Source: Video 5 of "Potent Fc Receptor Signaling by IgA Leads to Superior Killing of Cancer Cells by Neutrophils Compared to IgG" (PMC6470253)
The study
The authors mix human neutrophils, freshly isolated from healthy donors and not stimulated, with tumour cells and antibodies against tumour surface proteins (CD20, HER2 or EGFR). They compare antibodies of the IgA and IgG classes and study how neutrophils bind and respond to them through their Fc receptors.

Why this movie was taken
It is one of the live-imaging examples for the EGFR target. A431 tumour cells in suspension were loaded with calcein (green, a dye in the cytosol) and mixed with unlabelled neutrophils (seen only in the grey transmitted-light image) at 10 neutrophils per tumour cell, with anti-EGFR IgA2 at 5 μg/ml. No DNA dye is mentioned for this movie. Single panel, widefield microscope, 20× objective, 37°C and 5% CO2. Imaging started as soon as possible after the antibody was added; frames 30–60 s apart, for up to 2 h; exact interval not given and no clock printed. Scale bar 50 µm.

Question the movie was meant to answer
How do neutrophils and tumour cells behave towards each other when this antibody is present, and what happens to each over time?

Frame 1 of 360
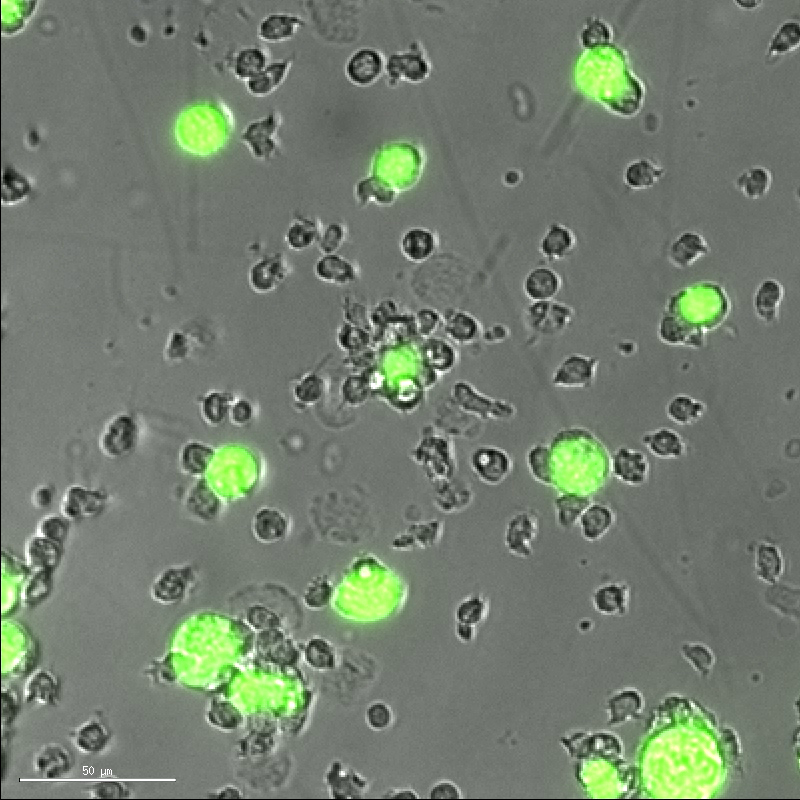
Two human cell types meet here: calcein-loaded A431 carcinoma cells, a line known for very high EGFR levels, and smaller, unlabelled, unstimulated neutrophils. Anti-EGFR IgA2 should coat the tumour cells with its Fab arms and offer its Fc tails to FcαRI (CD89) on neutrophils. In other work, clustering of this receptor signals through the FcR γ-chain to drive adhesion, nibbling of target membrane (trogocytosis), killing, and release of LTB4, which attracts more neutrophils. The movie tests whether contact leads to recruitment and tumour cell damage. Calcein is kept only by cells with an intact membrane, so sudden loss would suggest lysis, while its appearance in neutrophils would suggest uptake of tumour material.

Engagement has already begun. Most tumour cells carry one to several neutrophils, and one near the centre is ringed by about ten, although a single frame cannot show whether they were recruited or met it by chance. Many free neutrophils are elongated or ruffled, so they are probably polarised and crawling; others remain round. The tumour cells are still mostly brightly filled, so their membranes largely hold, and free neutrophils show no clear calcein. Several pale, flattened, calcein-negative bodies reach about tumour cell size. They could be dead tumour cells or neutrophils that have already flattened; one frame cannot tell which.

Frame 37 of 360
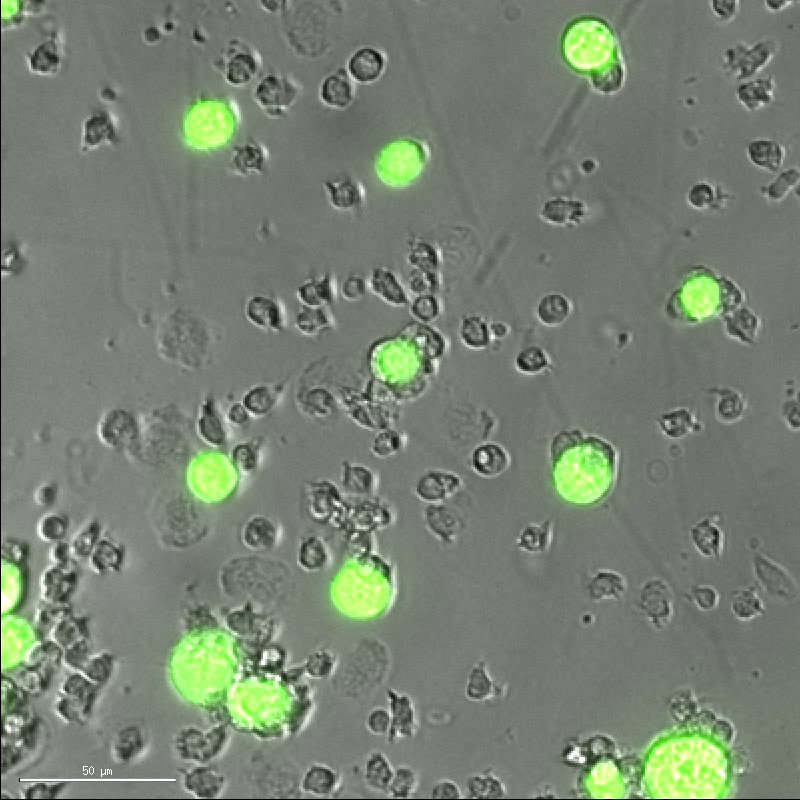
Neutrophils are changing faster than their targets. Two neutrophils attached to one A431 cell lose their dark, compact outlines, the lower one slightly earlier, then swell and flatten into pale, granular discs that stay beside it. An isolated cell, not touching a tumour cell, makes a similar change. At least some pale bodies are therefore neutrophils rather than tumour remnants. Each exposure is held for six file frames, so the flattening takes only two or three exposures, about 1–3 min. Such speed fits sudden lytic death or extreme spreading better than NETosis: with IgA-opsonised tumour cells in other work, NETs were scored only at 4 and 24 h (PMC13605220). Without a DNA dye, released chromatin cannot be shown.

Neutrophil recruitment is local and reversible. Neutrophils gather near the tumour cells at the left edge and a clump forms just above another, as expected if LTB4 relays the signal, but the crowded ring around the central tumour cell thins. The followed tumour cells retain calcein, so there is no clear tumour lysis yet.

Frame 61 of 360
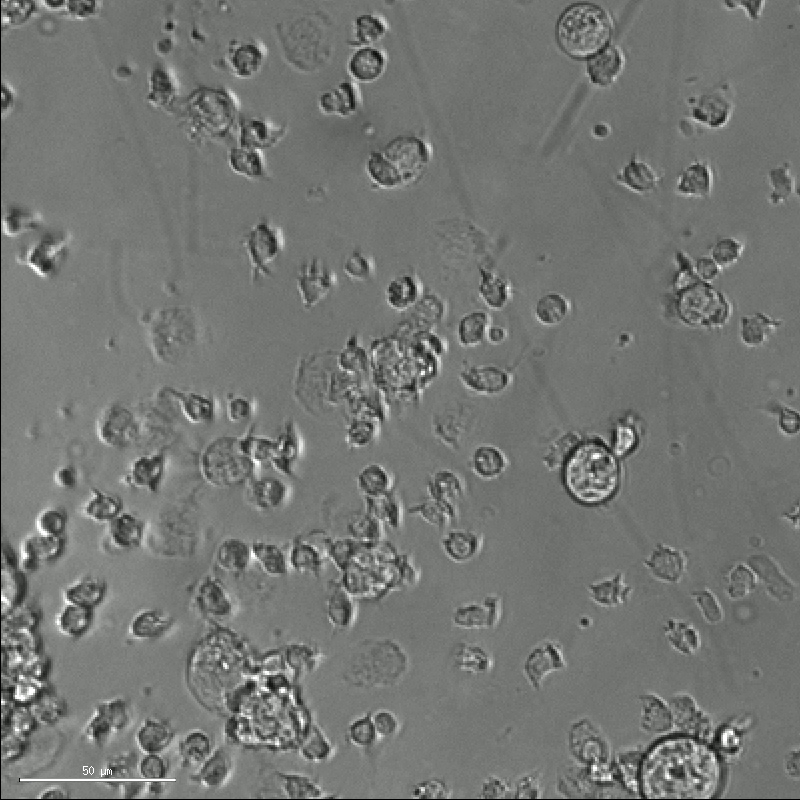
Neutrophils keep redistributing among the tumour cells, which fits repeated local signalling rather than one permanent attachment. The clump above the lower-central A431 cell loosens; neutrophils then string out between that target and its upper-left neighbour, and several touch the neighbour. Other neutrophils newly crowd the upper-left tumour cell, and one presses closely against the tumour cell near the top centre. Integrin adhesion and short-range attractants such as LTB4 could drive this, but chance encounters may contribute.

The pale disc between these targets, probably a dead neutrophil, fades almost completely as neutrophils crawl over it, so its remains may be dispersing or being cleared.

Calcein vanishes from every tumour cell together, in the single exposure shown here, including lightly contacted ones. This is almost certainly a missing fluorescence exposure, not lysis; the companion recording of the same experiment goes dark at this same frame number. The tumour bodies persist: some stay smooth and round, while heavily engaged ones look rough and granular, possibly from overlying neutrophils or membrane damage. Membrane integrity cannot be judged here.

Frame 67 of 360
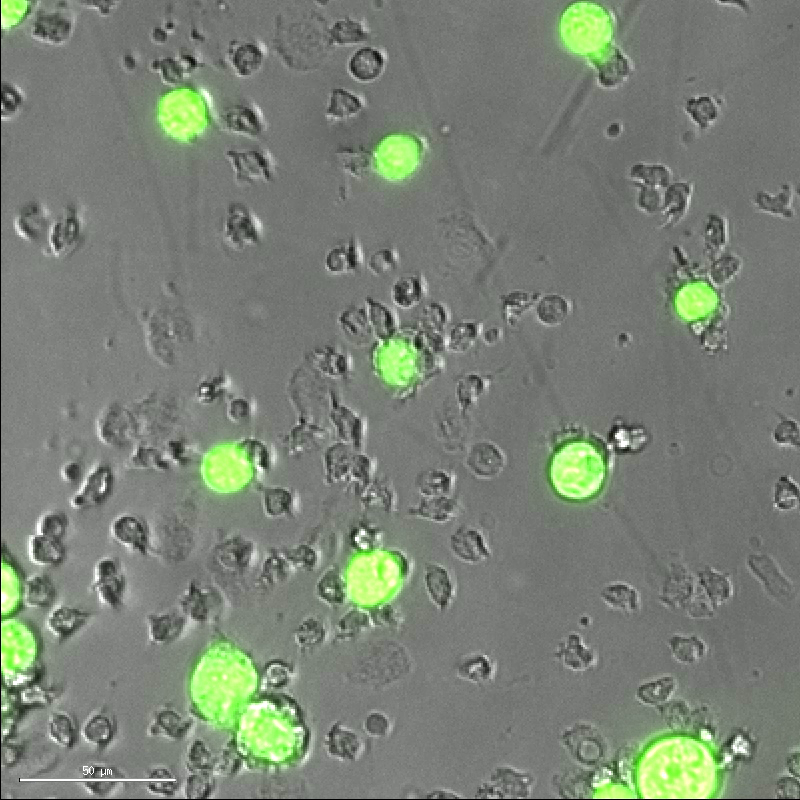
Calcein is back in every A431 cell at once, confirming the missing exposure and showing that the followed tumour cells still have largely intact membranes. That includes the rough, granular targets, so their texture is better explained by overlying neutrophils or surface distortion than by lysis. Contact alone has therefore not yet killed them.

The neutrophils remain motile and keep trading places. One now lies crescent-shaped against the right side of the left-central target, while a teardrop-shaped neighbour points a thin process toward it. New cells gather above the central tumour cell, whose ring had thinned earlier, and the neutrophil pressed against the top-centre cell now lies at its margin, apparently loosening. The large lower-left tumour cell tapers toward neutrophils above it, where a fine strand was already visible, so adherent neutrophils may be pulling on its membrane. This could precede trogocytosis, but no clear calcein appears inside free neutrophils.

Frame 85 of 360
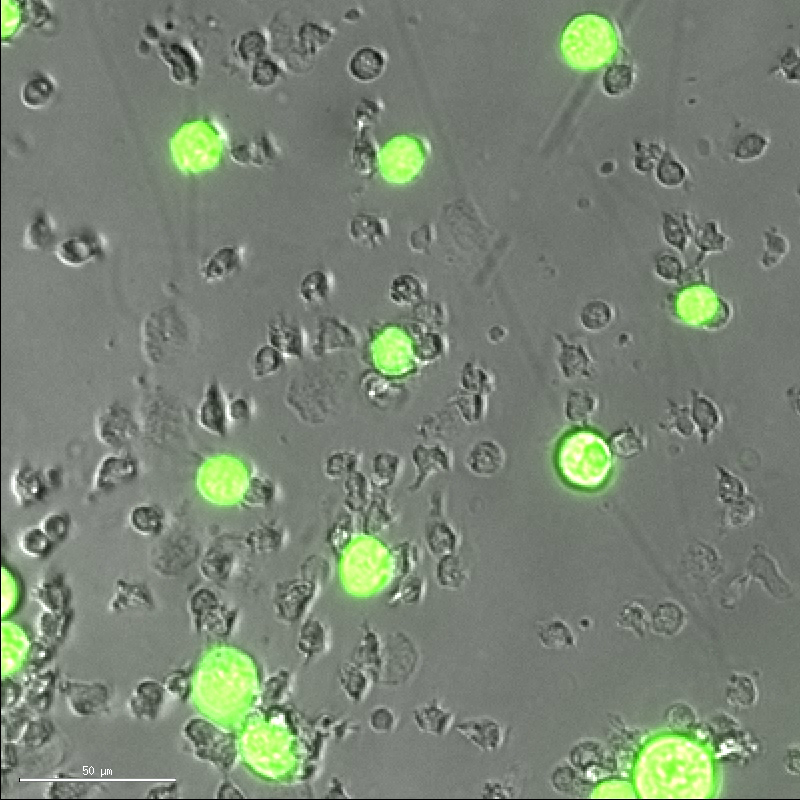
The neutrophils are engaging tumour cells in short, repeated bouts, and their targets are surviving them. The central A431 cell loses most of the neutrophils above it as they crawl left. Its rough surface becomes smooth late in the interval, with calcein retained, supporting my view that the roughness came from neutrophils lying over it. Meanwhile a column of neutrophils extends down to the lower-central target, consistent with local attraction, perhaps LTB4, although chance encounters remain possible.

These contacts apparently carry force. The tumour cell near the top edge was drawn out toward an attached neutrophil, then rounds up while that neutrophil becomes compact beside it, as expected if adhesion slackens and an intact cortex recoils. The upper-left target shifts by about 10 µm while its neighbours do not follow, so crawling neutrophils may have pushed or dragged it.

Neutrophils also leave a pale, granular body beside the central target, probably a dead cell they had partly covered. No tumour lysis or clear calcein uptake is visible.

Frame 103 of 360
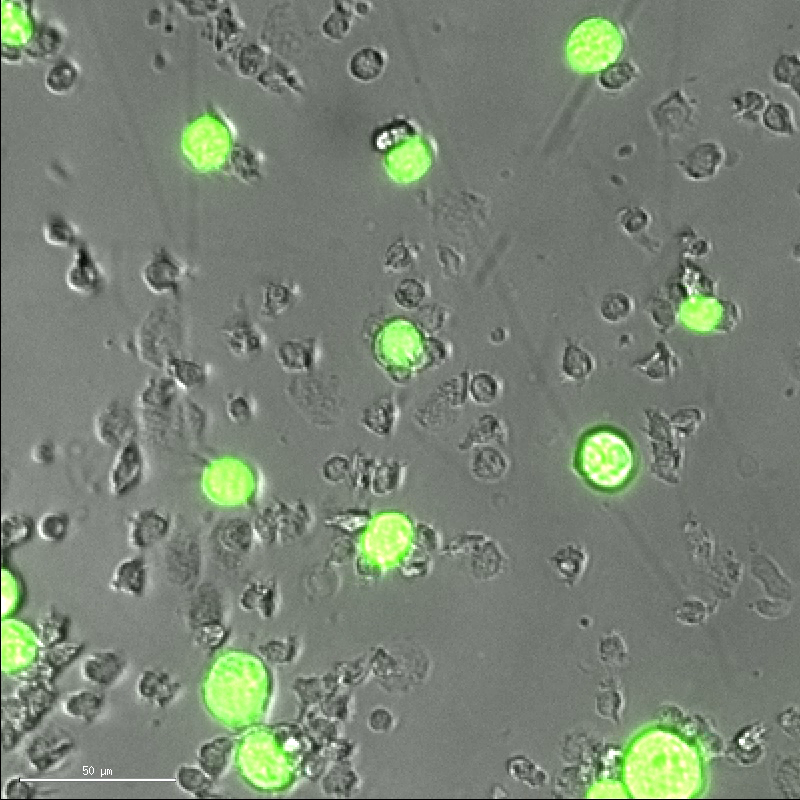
Neutrophils are releasing some A431 cells while tightening their hold on others, so engagement is decided contact by contact. The right-central tumour cell loses both of its neutrophils early in the interval. The one above it leaves trailing a narrow tail toward the target, probably a uropod whose adhesions release last. That target keeps its calcein, so this contact did not lyse it.

At the top-centre tumour cell the opposite happens: loosely placed neutrophils gather into a compact, refractile mass pressed against its margin, leaving a flattened interface. Neutrophils also pile closely onto the far-right target. This fits FcαRI- and integrin-driven spreading into a firm contact, though neutrophils climbing over the target could look similar.

The lower-central target moves steadily about 11 µm up and to the right, away from a pale body that stays put, so the motion is not stage drift. Surrounding neutrophils are probably pulling or pushing it. I see no tumour lysis or clear calcein transfer.

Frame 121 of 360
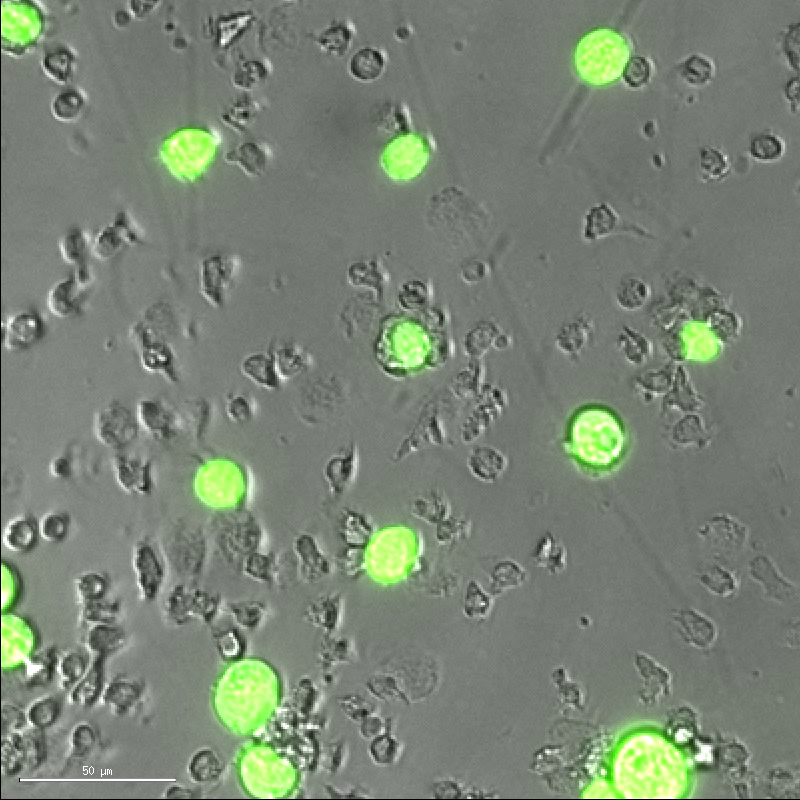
Neutrophils are now wrapping some A431 cells more fully, while other contacts remain brief. Rough neutrophil bodies progressively enclose the central target. By the end it is drawn into an oval of about 18 × 14.5 µm, while its calcein area and brightness hold, so it is being squeezed or pulled rather than lysed or shrunk. Above the far-right target, compact neutrophils spread into a broad, granular sheet as the target moves about 9 µm down. Others, earlier beside the right-central cell, gather below it, as local LTB4 relay could explain.

The right-central target is briefly touched on its right side, where its margin becomes irregular, then smooths after the neutrophils leave. A small projection remains on the opposite side, perhaps a bleb. The firm contact I described at the top-centre cell was transient: its bright neutrophil rounds up, pulls back and loses its compact form.

The upper-left target becomes angular late in the interval, probably through traction from adherent neutrophils, although its own cortex could contribute. Followed targets retain calcein; transfer into neutrophils remains unproven.

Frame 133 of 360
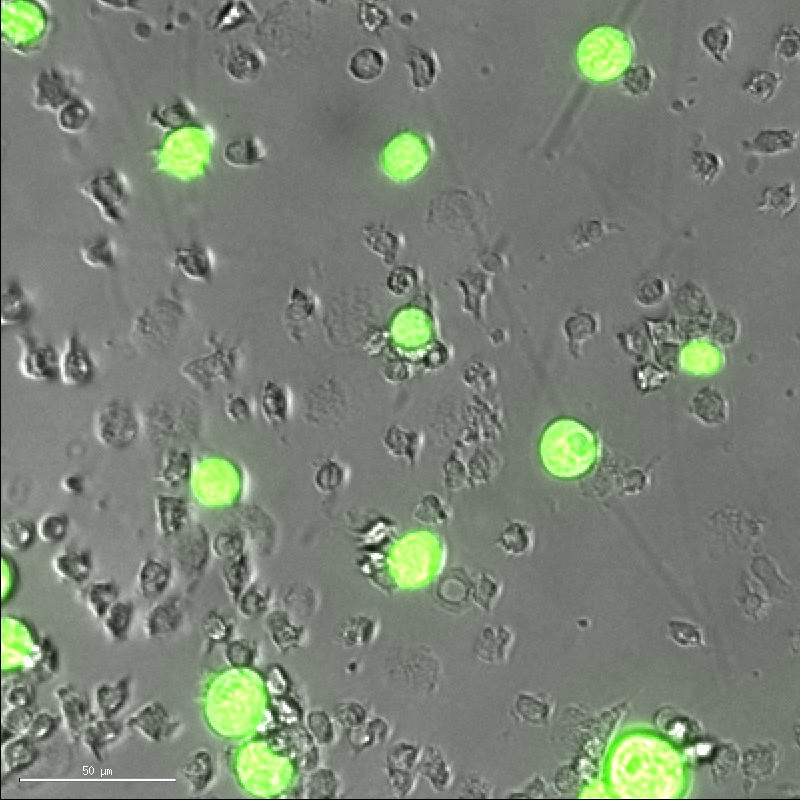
Neutrophils are dropping some holds while several A431 cells deform or move, yet none of the followed targets lyses. Around the central target, the enclosing neutrophils draw together beneath it, and the cell rounds up from an oval of about 18 × 14.5 µm to about 15 × 14.5 µm with its calcein bright. Its oval outline was therefore probably a reversible deformation imposed by the gripping neutrophils, with the cortex recoiling once the grip shifted. The sheet above the far-right target breaks up into compact cells along its left side, and the top-centre cell loses its neutrophil altogether.

The lower-central target shifts about 8 µm away from refractile neutrophils massed on one side, probably pushed by them. The upper-left target grows short, calcein-filled spikes, and the large lower-left cell develops finer ones opposite its main neutrophil cluster. These may be retraction fibres or the tumour cells' own filopodia rather than pieces being bitten off.

Some neutrophils seem to be failing instead: a hollow ring forms beside the lower-central target, and pale, swollen discs appear below the left-central one. Lytic death is likely, but NETosis is unproven.

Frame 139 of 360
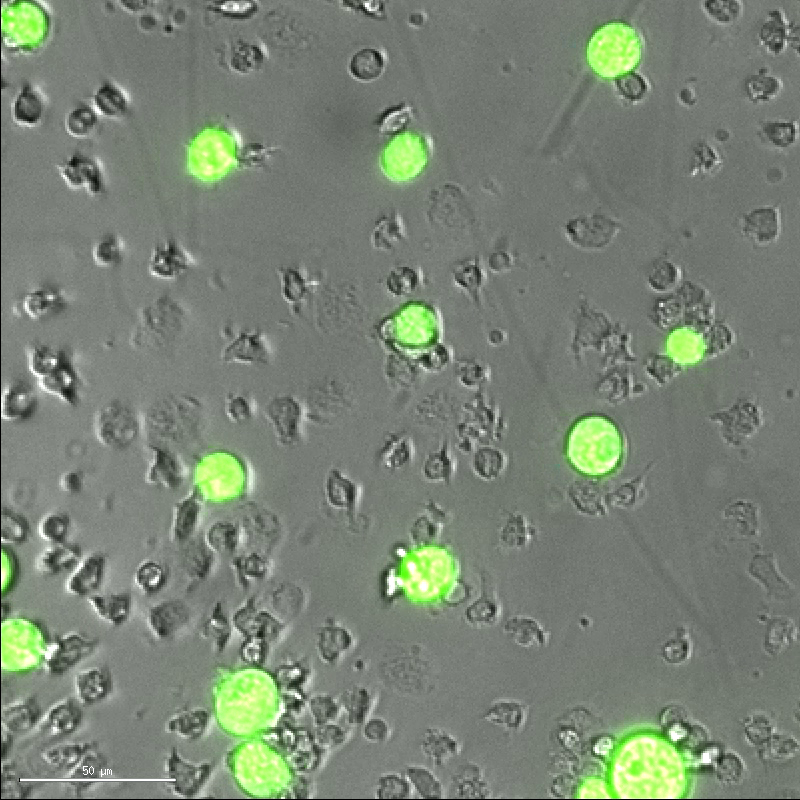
Neutrophils keep moving and reshaping A431 cells without lysing them. The upper-left target shifts about 9 µm toward the neutrophil on its right, and the two now touch. Its calcein-filled spikes shorten as it rounds up, so they were probably retraction fibres or other reversible protrusions. The far-right target changes from oval to round and moves about 6 µm as several neutrophils leave its left side for open ground, consistent with eased squeezing or pulling.

The lower-central target shifts about 6 µm away from the refractile neutrophils on its left and partly covers the hollow ring. That motion fits pushing; the ring's smaller visible area therefore need not mean collapse. Beneath the central cell, neutrophils tighten into a thin cup with a pointed side, as expected for spreading along an opsonised surface, although phagocytic intent is unproven.

A refractile neutrophil newly touches the top-centre target, so release was not permanent. All followed targets retain calcein, and none is clearly transferred.

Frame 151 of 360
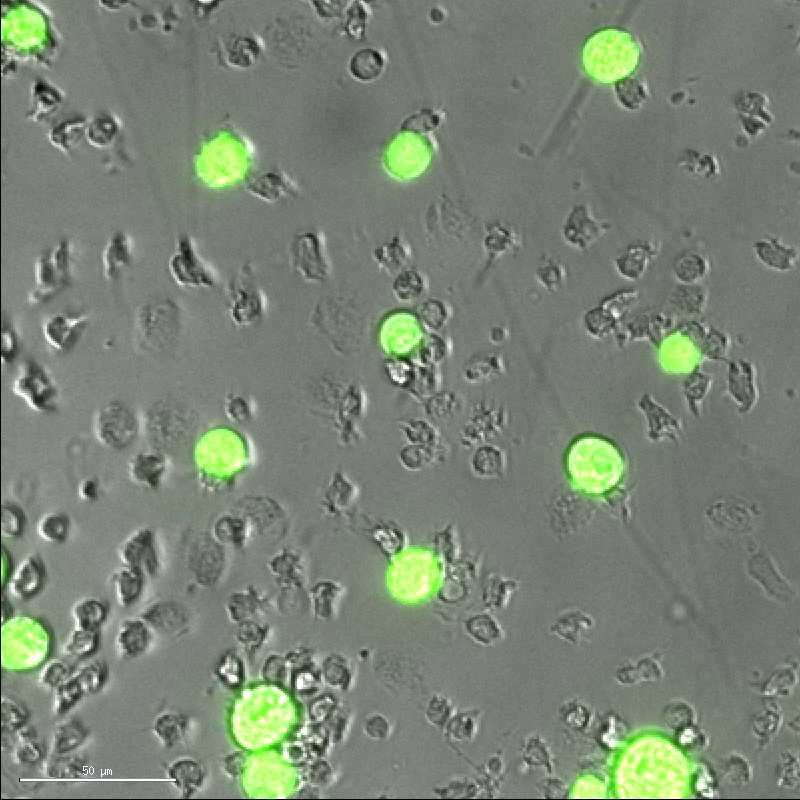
Neutrophils are both pushing and pulling the A431 cells. The left-central target first shifts about 9 µm away from a neutrophil newly attached on its right, then moves up and back as that neutrophil, or another, lies beneath it, as expected if it is pushed by cells crawling against it. The lower-central target instead returns about 7 µm toward the refractile neutrophils on its left, so pushing alone no longer explains its motion. That return uncovers an intact hollow ring, confirming that the target had merely covered it.

Adhesion remains brief at some targets and builds at others. The cup beneath the central cell breaks into separate neutrophils, while a collar assembles over the large lower-left cell, perhaps through LTB4 relay. The spiky upper-left target loses its neighbour.

Below the right-central target, a neutrophil flattens into a pale, granular disc, probably another lytic death, although extreme spreading remains possible. All followed targets keep their calcein, so neutrophils still appear to be failing before their targets.

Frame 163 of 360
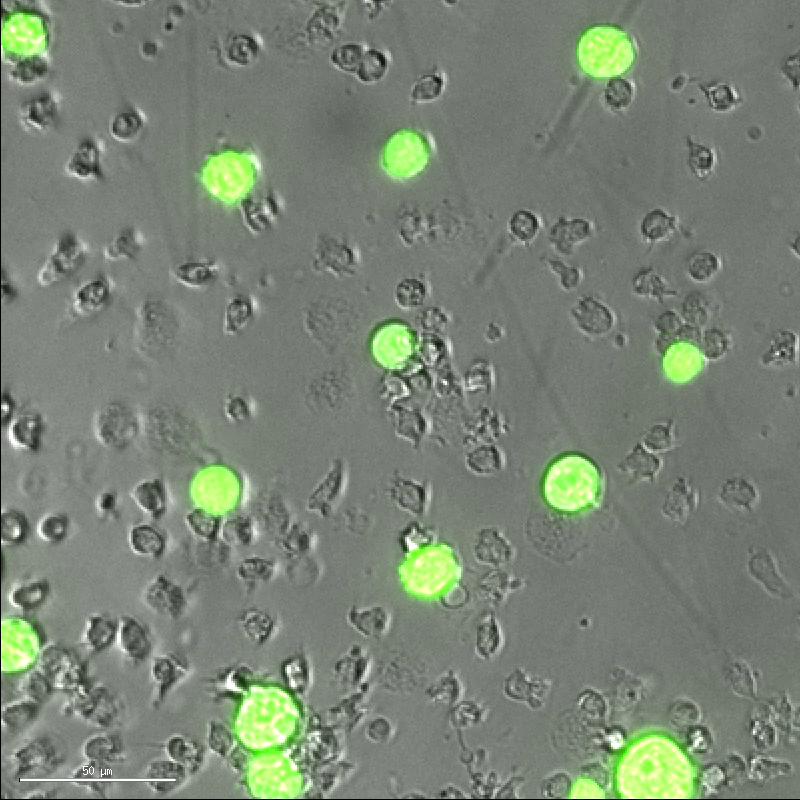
Neutrophils keep dragging and shoving the A431 cells, mostly through brief contacts. The left-central target barely moves at first, then travels about 12 µm toward neutrophils gathering beneath it. That suggests pulling, although a neutrophil crawling underneath could carry it. The right-central target is touched on its right side, then shifts about 9 µm away as those neutrophils separate, partly covering the pale disc below. A small protrusion remains on its lower right margin, perhaps a bleb or membrane stretched by the lost contact.

At the lower-central target, the refractile neutrophil stretches into a pointed, taut shape, then becomes compact again while still attached, and the target's surface turns spiky. This fits contractile tugging, and could precede trogocytosis, but no detached calcein-filled fragment is clear.

The top-centre cell is released again, and the collar over the large lower-left cell loosens, so that recruitment was not sustained. Near the large lower-right target, a neutrophil probably flattens into another pale disc. All followed targets retain calcein.

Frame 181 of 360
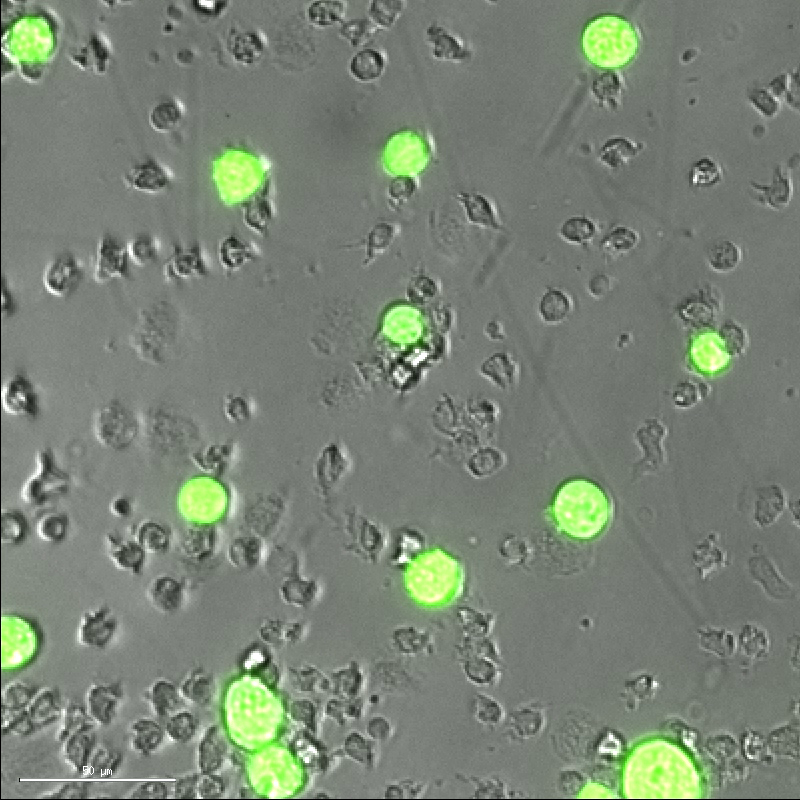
Neutrophils are tightening some grips, and these contacts seem to pull A431 membranes. Beneath the central target, scattered neutrophils gather into a dense, refractile stack while the target shifts about 7 µm away. The large lower-left cell, round at first, stretches toward the refractile neutrophil on its upper margin, as expected if adhesion is coupled to actomyosin contraction. Others change hands: the far-right target's cap thins, one neutrophil now indents or overlaps its edge, and the top-centre cell is re-engaged from below. All followed targets keep their calcein, with no clear transfer.

The hollow ring beside the lower-central target disappears after a neutrophil passes against it. It may have ruptured, been carried off, or slipped under the target, whose edge already overlaps it and creeps about 2 µm further toward it.

Between the central and far-right targets, what is probably one neutrophil flattens into a pale, granular shape, then becomes compact again. Some pale discs I called probable deaths could therefore be reversible spreading; only persistent ones remain good candidates for lytic death.

